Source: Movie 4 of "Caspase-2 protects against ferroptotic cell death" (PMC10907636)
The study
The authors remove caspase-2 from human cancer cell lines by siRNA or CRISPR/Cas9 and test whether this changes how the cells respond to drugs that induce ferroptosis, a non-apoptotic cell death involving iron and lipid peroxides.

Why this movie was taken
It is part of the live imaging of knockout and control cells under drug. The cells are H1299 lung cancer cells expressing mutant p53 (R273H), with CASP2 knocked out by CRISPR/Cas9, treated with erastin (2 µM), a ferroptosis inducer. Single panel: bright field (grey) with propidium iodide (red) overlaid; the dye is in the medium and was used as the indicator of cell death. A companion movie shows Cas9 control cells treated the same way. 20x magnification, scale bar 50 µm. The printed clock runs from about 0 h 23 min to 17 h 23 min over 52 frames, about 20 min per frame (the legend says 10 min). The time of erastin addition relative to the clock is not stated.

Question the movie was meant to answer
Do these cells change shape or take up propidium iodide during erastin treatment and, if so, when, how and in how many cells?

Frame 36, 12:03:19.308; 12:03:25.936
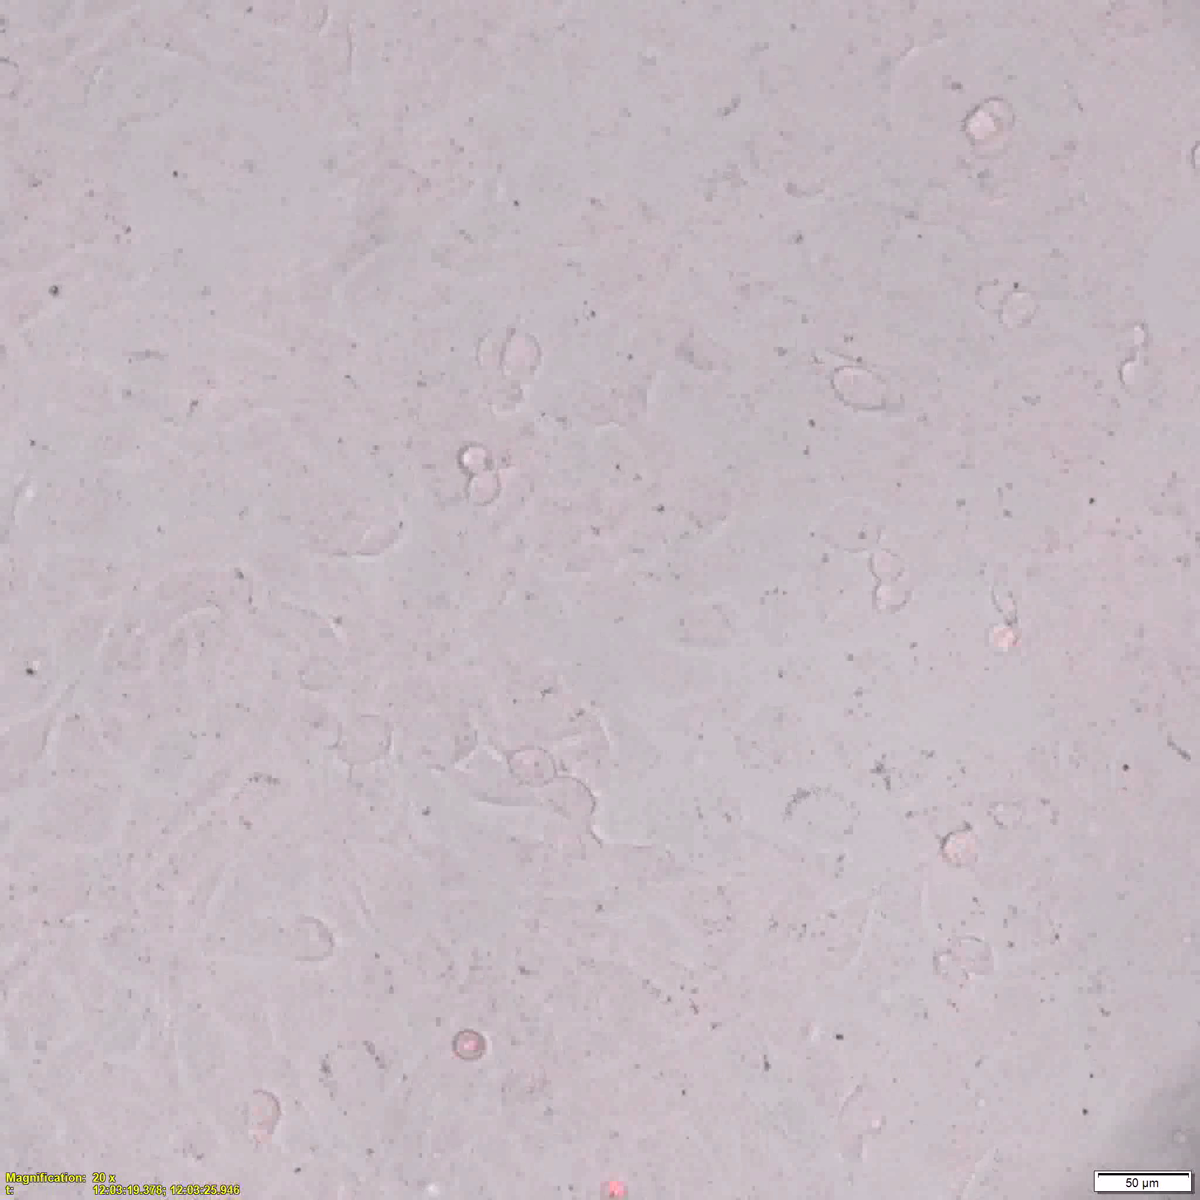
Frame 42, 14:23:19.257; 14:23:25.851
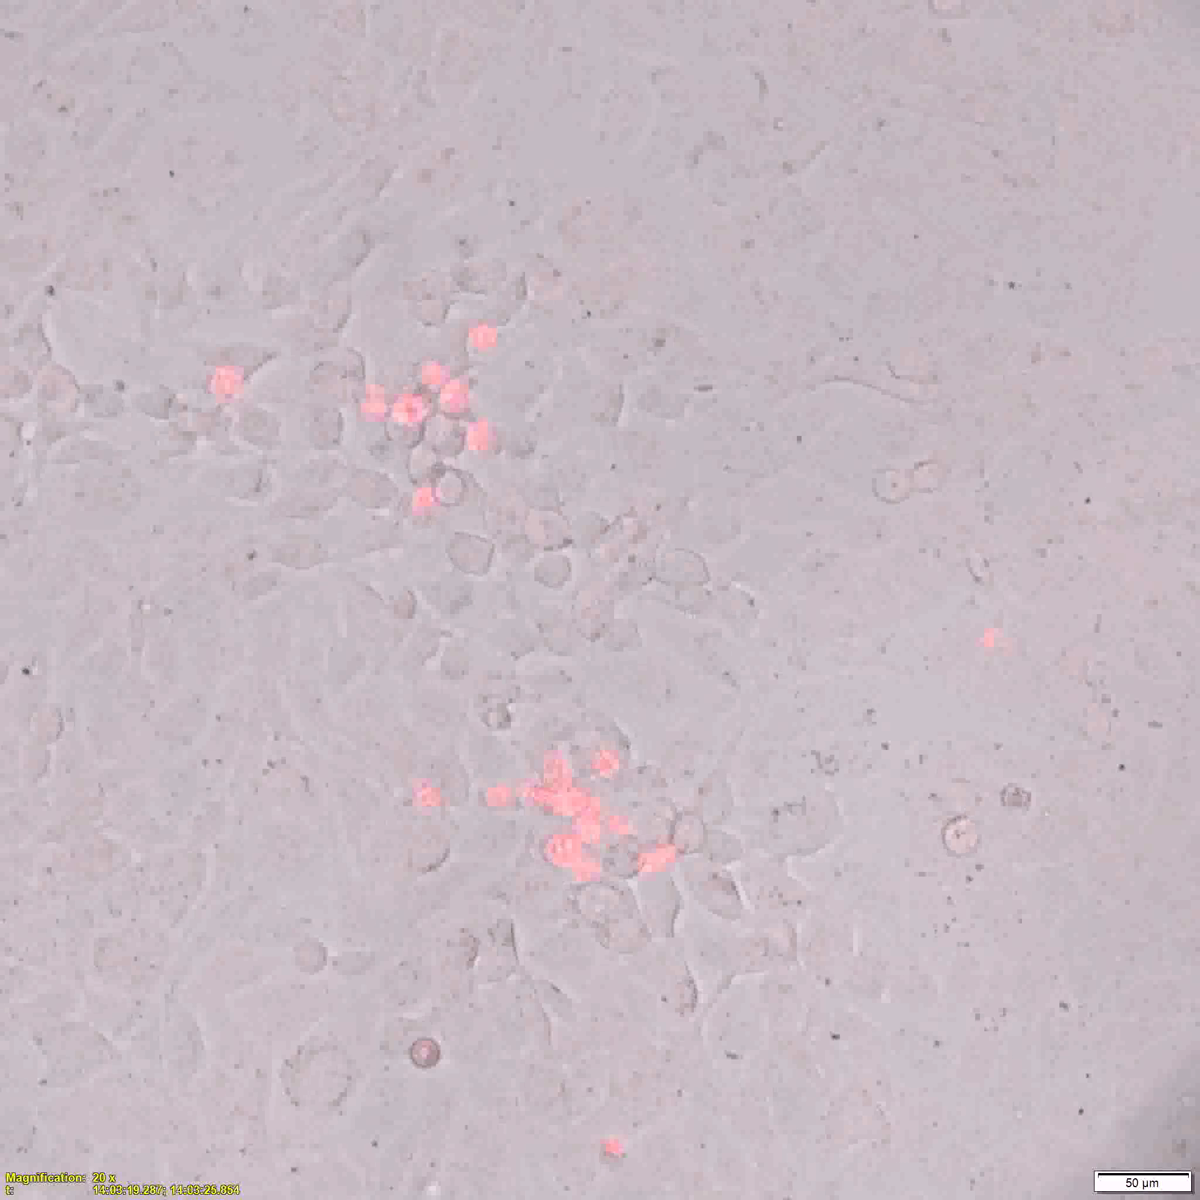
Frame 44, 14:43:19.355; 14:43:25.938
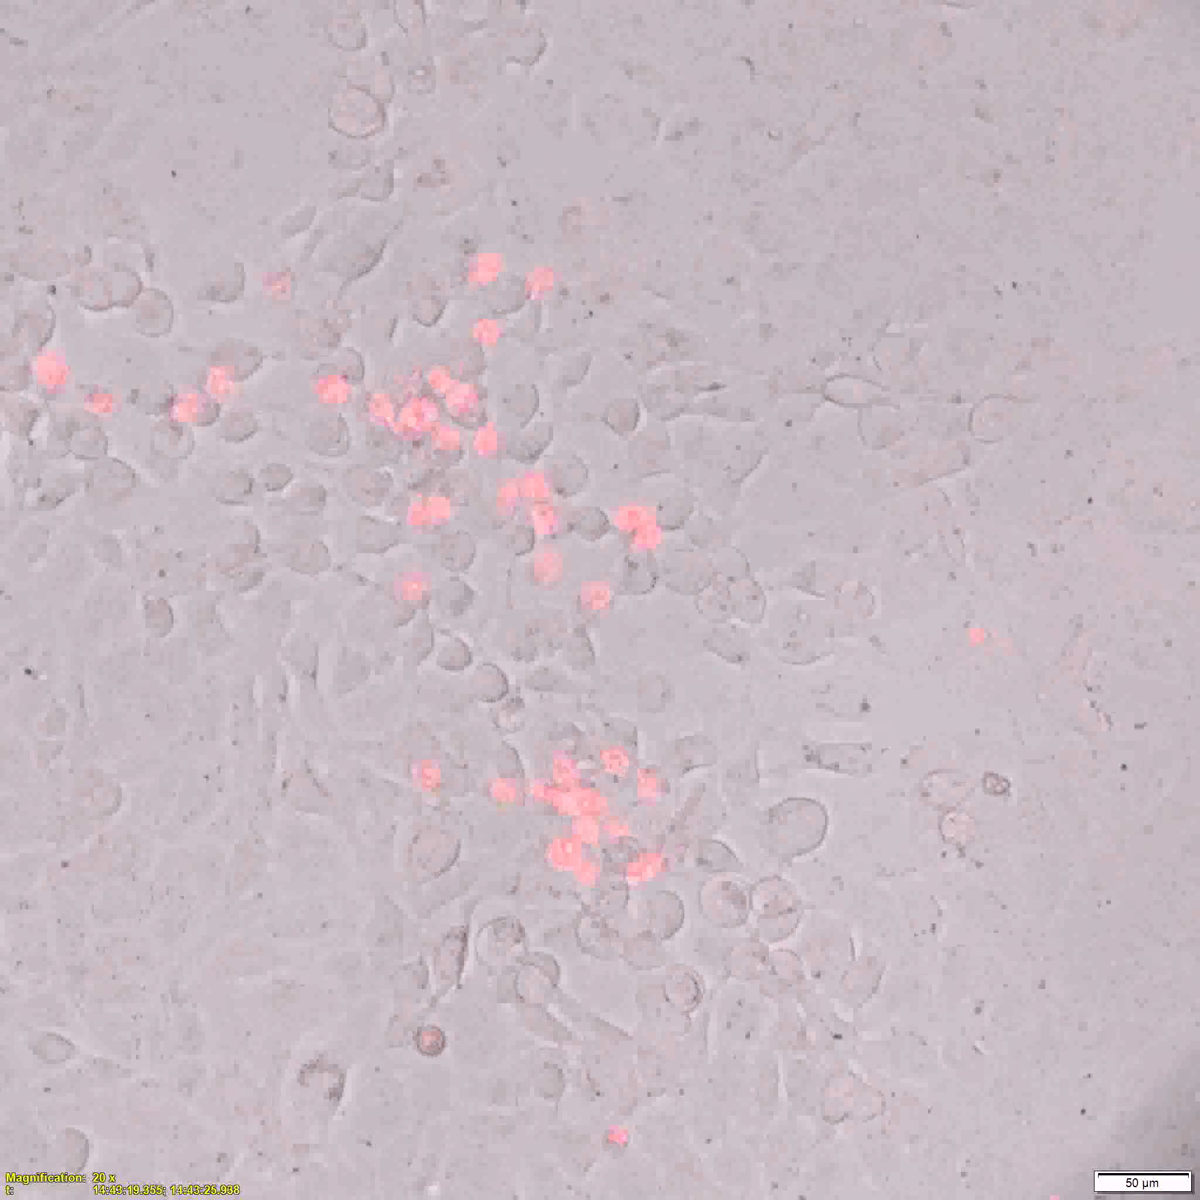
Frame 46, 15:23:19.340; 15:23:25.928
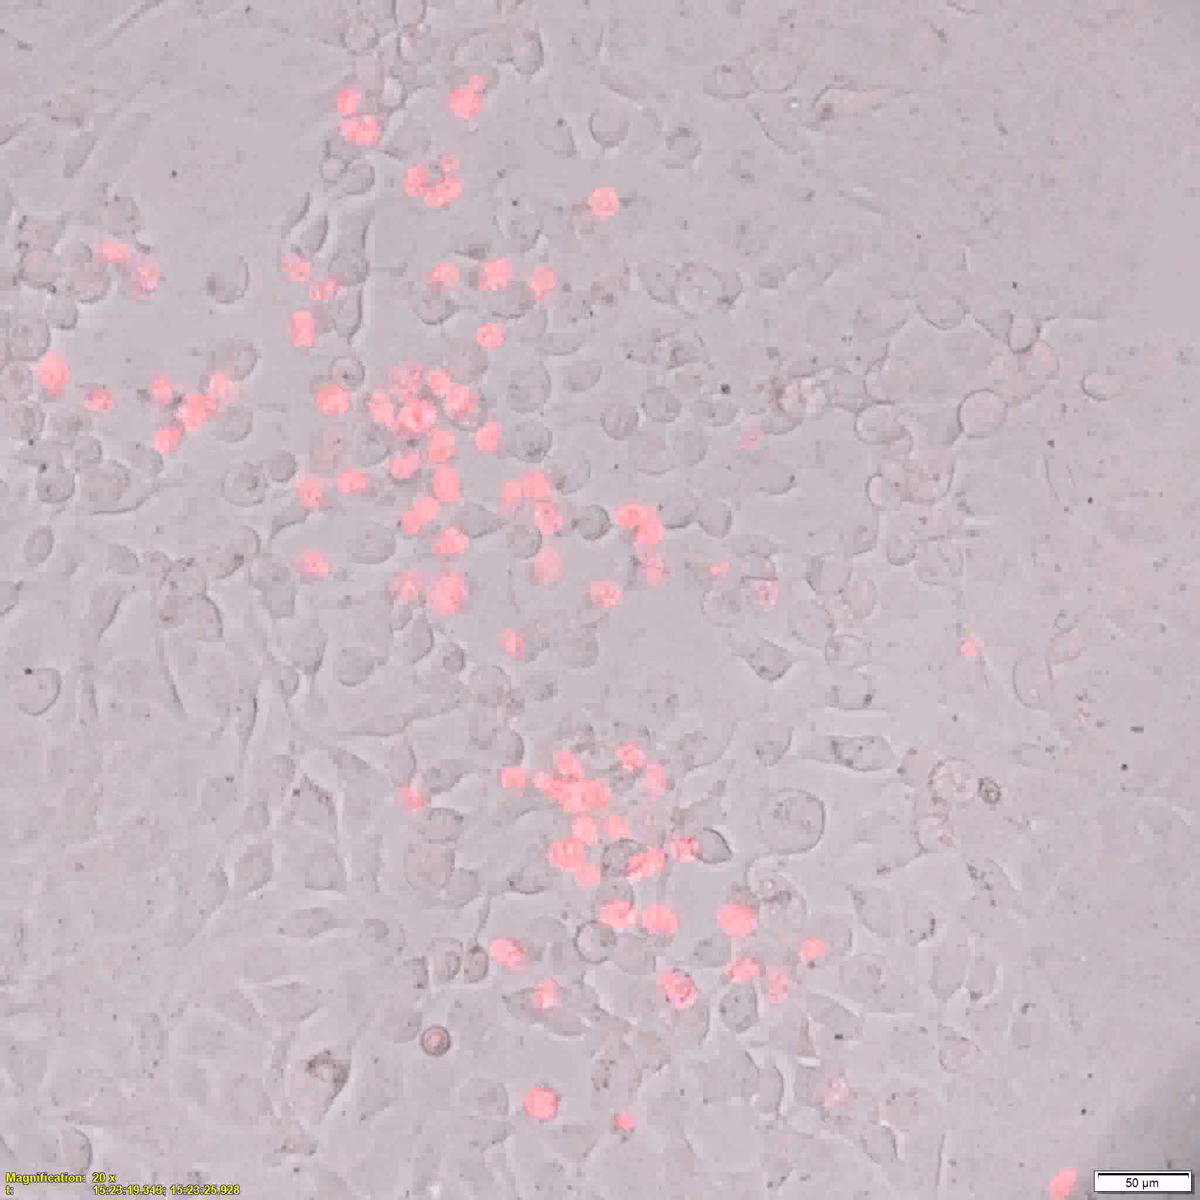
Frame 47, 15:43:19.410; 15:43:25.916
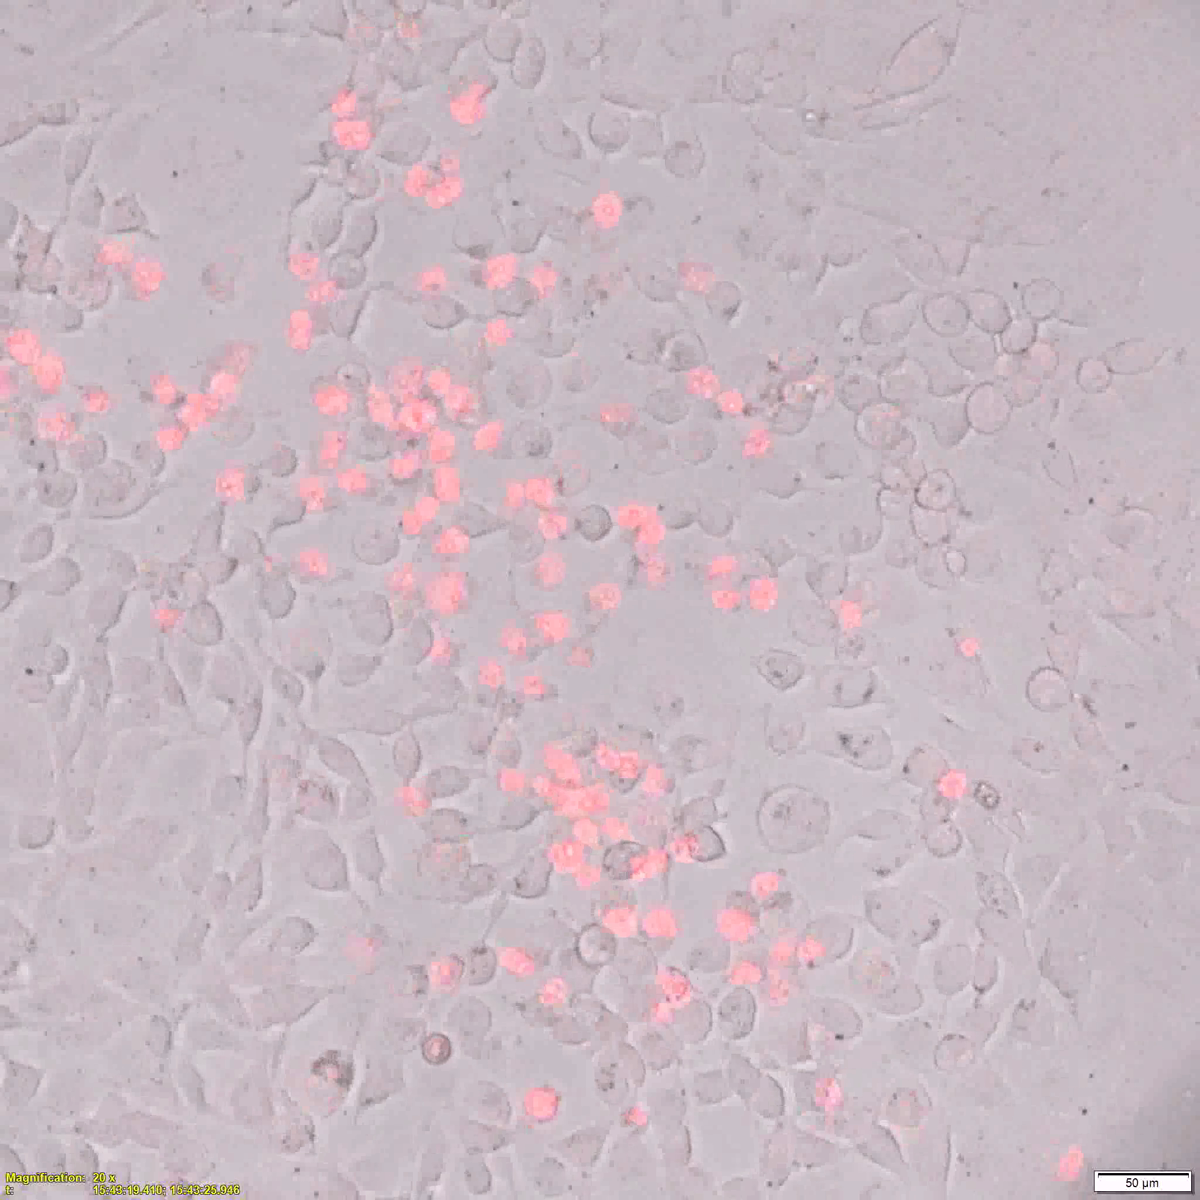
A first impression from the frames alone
A whole group of cells contracts and rounds before any of them ruptures. In frame 40 roughly ten or more neighbouring cells around the upper focus have drawn in or rounded, with only faint granular tint. Strong propidium iodide first appears among them in frame 41. The lower focus is similar on a smaller scale: two or three linked cells pull in with taut attachments in frames 36-37, before the first strong staining in frame 38. If a signal passes between cells, it is therefore acting before lysis, so contents released through a ruptured membrane are unlikely to start the focus. Inference: an earlier event such as lipid peroxidation at cell contacts, calcium entry or mechanical pulling recruits neighbours, or the patch shares a common weakness. The notes describe contraction before staining in single cells but not this group-level order at the origin.

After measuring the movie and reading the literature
Neighbouring cells draw in before the first bursts
In erastin-treated lung cancer cells lacking caspase-2, a patch of about 14 neighbouring cells drew in or rounded 20-40 minutes before any of them stained strongly with a death dye, but one cell was already faintly red while the patch was forming, so a small early leak cannot be ruled out.

Ferroptotic cells change shape before their membrane gives way. The question is whether, where death begins, one cell bursts and its neighbours follow, or several are already committed together.

The test that matters most, whether any dye enters before the group contracts, did not come out clean. At the upper focus one cell is already faintly red in frames 39-40 (19.6 and 23.5, against 16.7 for the brightest live-looking rounded cell earlier), and group contraction becomes plain in the same frame 39. With 20 minutes between frames their order is unresolved. My first report measured the wrong place and missed this.

What holds is narrower. Of 14 cells I marked as contracted or rounded in frame 40, none was strongly stained; two were in frame 41 and eight by frame 42, counted by eye. The lead over strong staining is 20-40 minutes. At the lower focus two linked cells had contracted in frame 36 with red at background; a weak red spot follows in frame 37 and strong staining in frame 38. Across the movie's early deaths, the surroundings had contracted one frame earlier in 8 of 10 events (frames 38-41) and 23 of 25 (frames 42-44), against about 7% of control disks; four events had not.

Movie 2, same genotype, no dye, about 73 s per frame, shows a second sizeable patch: roughly 8-10 linked cells draw in before the first visible collapse at frames 47-48. An off-field source and an invisible leak remain possible. Movie 1 does not repeat it: one or two cells contract and another is dividing. Movie 3 has too few deaths.

So full rupture of a member is unlikely to start these patches, which partly supports the interpretation. Leakage through small pores is not excluded, and nothing here separates a transmitted signal from shared weakness or pulling. Lysate from the lower focus, 191 µm away, is unlikely, because the midpoint contracts only from frame 42.

The source paper describes ballooning then bursting in single cells, not group order. The nearest paper I opened times calcium, rounding and propidium iodide in single erastin-treated cells (PMC8167089). Rupture-independent spread is the title of a 2020 paper I could not open. What remains new is a group-level example at a spontaneous focus, of a known kind. Minute-scale imaging with peroxidation, calcium and dye reporters would settle the order.

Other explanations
(1) Early weak leak from one leader cell recruits the others: now a serious rival, 0.4. For: a faintly red cell in f39-40 at the upper focus and in f37 at the lower focus; nanopores and Ca2+ flux precede bursting (PMC8167089). Against: 2 lower-focus cells contracted in f36 at background red; tint lies in coarse compression blocks. (2) Shared local weakness without a signal: 0.3; fits the origin, less so the later outward spread (median distance of new PI cells from the foci 47 to 227 µm over f42-52). (3) Mechanical pulling by a leader cell through attachments: contributory 0.3, sole cause 0.07. For: taut links, and in Movie 2 the star-centre cell's edge signal rises before the group's (1.65 vs 1.07 at frame 13). Against: force unmeasured. (4) Lysate from the lower focus started the upper one: 0.07; a disk midway (496,608) stays at 1.6% or less through f41 and rises to 4.2% in f42. (5) Display, focus or compression artefact: 0.05 for the group contraction, since Movie 2 shows it by shape; higher for the faint tint. (6) Mitotic rounding: explains the initial pair in f36-37, not the group.

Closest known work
Nearest opened: PMC8167089 (passages): erastin or RSL3, single cells, Ca2+ rise, rounding, then PI, 5 min sampling. Same: rounding precedes PI. Different: single cells, not neighbours at an origin. PMC11639682 (opened): ferroptotic ROS trigger waves, nuclear dye rise 1-2 h before Sytox Green; no contraction focus in the passages read. PMC11947162 (opened): peroxidation spreads by membrane contact; cells oxidise, then rupture, and adjacent cells follow with a delay; blebbistatin enhanced spread, which weighs against contractility being required. Reviews PMC13440254 and PMC13503882 (passages). PMC7644276 (Riegman 2020) could not be opened; its title states propagation independent of cell rupture, the same conclusion. PMC8007748: search abstract only. Left as new: only the group-level picture, several neighbours contracted before the first strong PI cell at a spontaneous focus in CASP2-/- H1299 p53R273H cells.

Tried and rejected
Withdrawn: upper-focus disk and boxes of checks (wrong place), and my earlier statement that the faint red is within the range of ordinary rounded cells. Not used: automated per-cell lag (noisy), tile lag (8% false positives), front speed 0.88 µm/min (regression over two foci with infill), per-cell PI windows (overlap). Against a uniform rule: the disk at (700,500) showed only a weak edge rise (1.6% in f43) before PI in f44, and 4 of 35 strong-PI events had no prior local contraction by the detector. Movie 3 ends at 0.14% PI area against 13.6% in the main movie at frame 52, so it cannot test genotype. Movie 1 was over-read in my first report: one of its rounded cells was dividing.

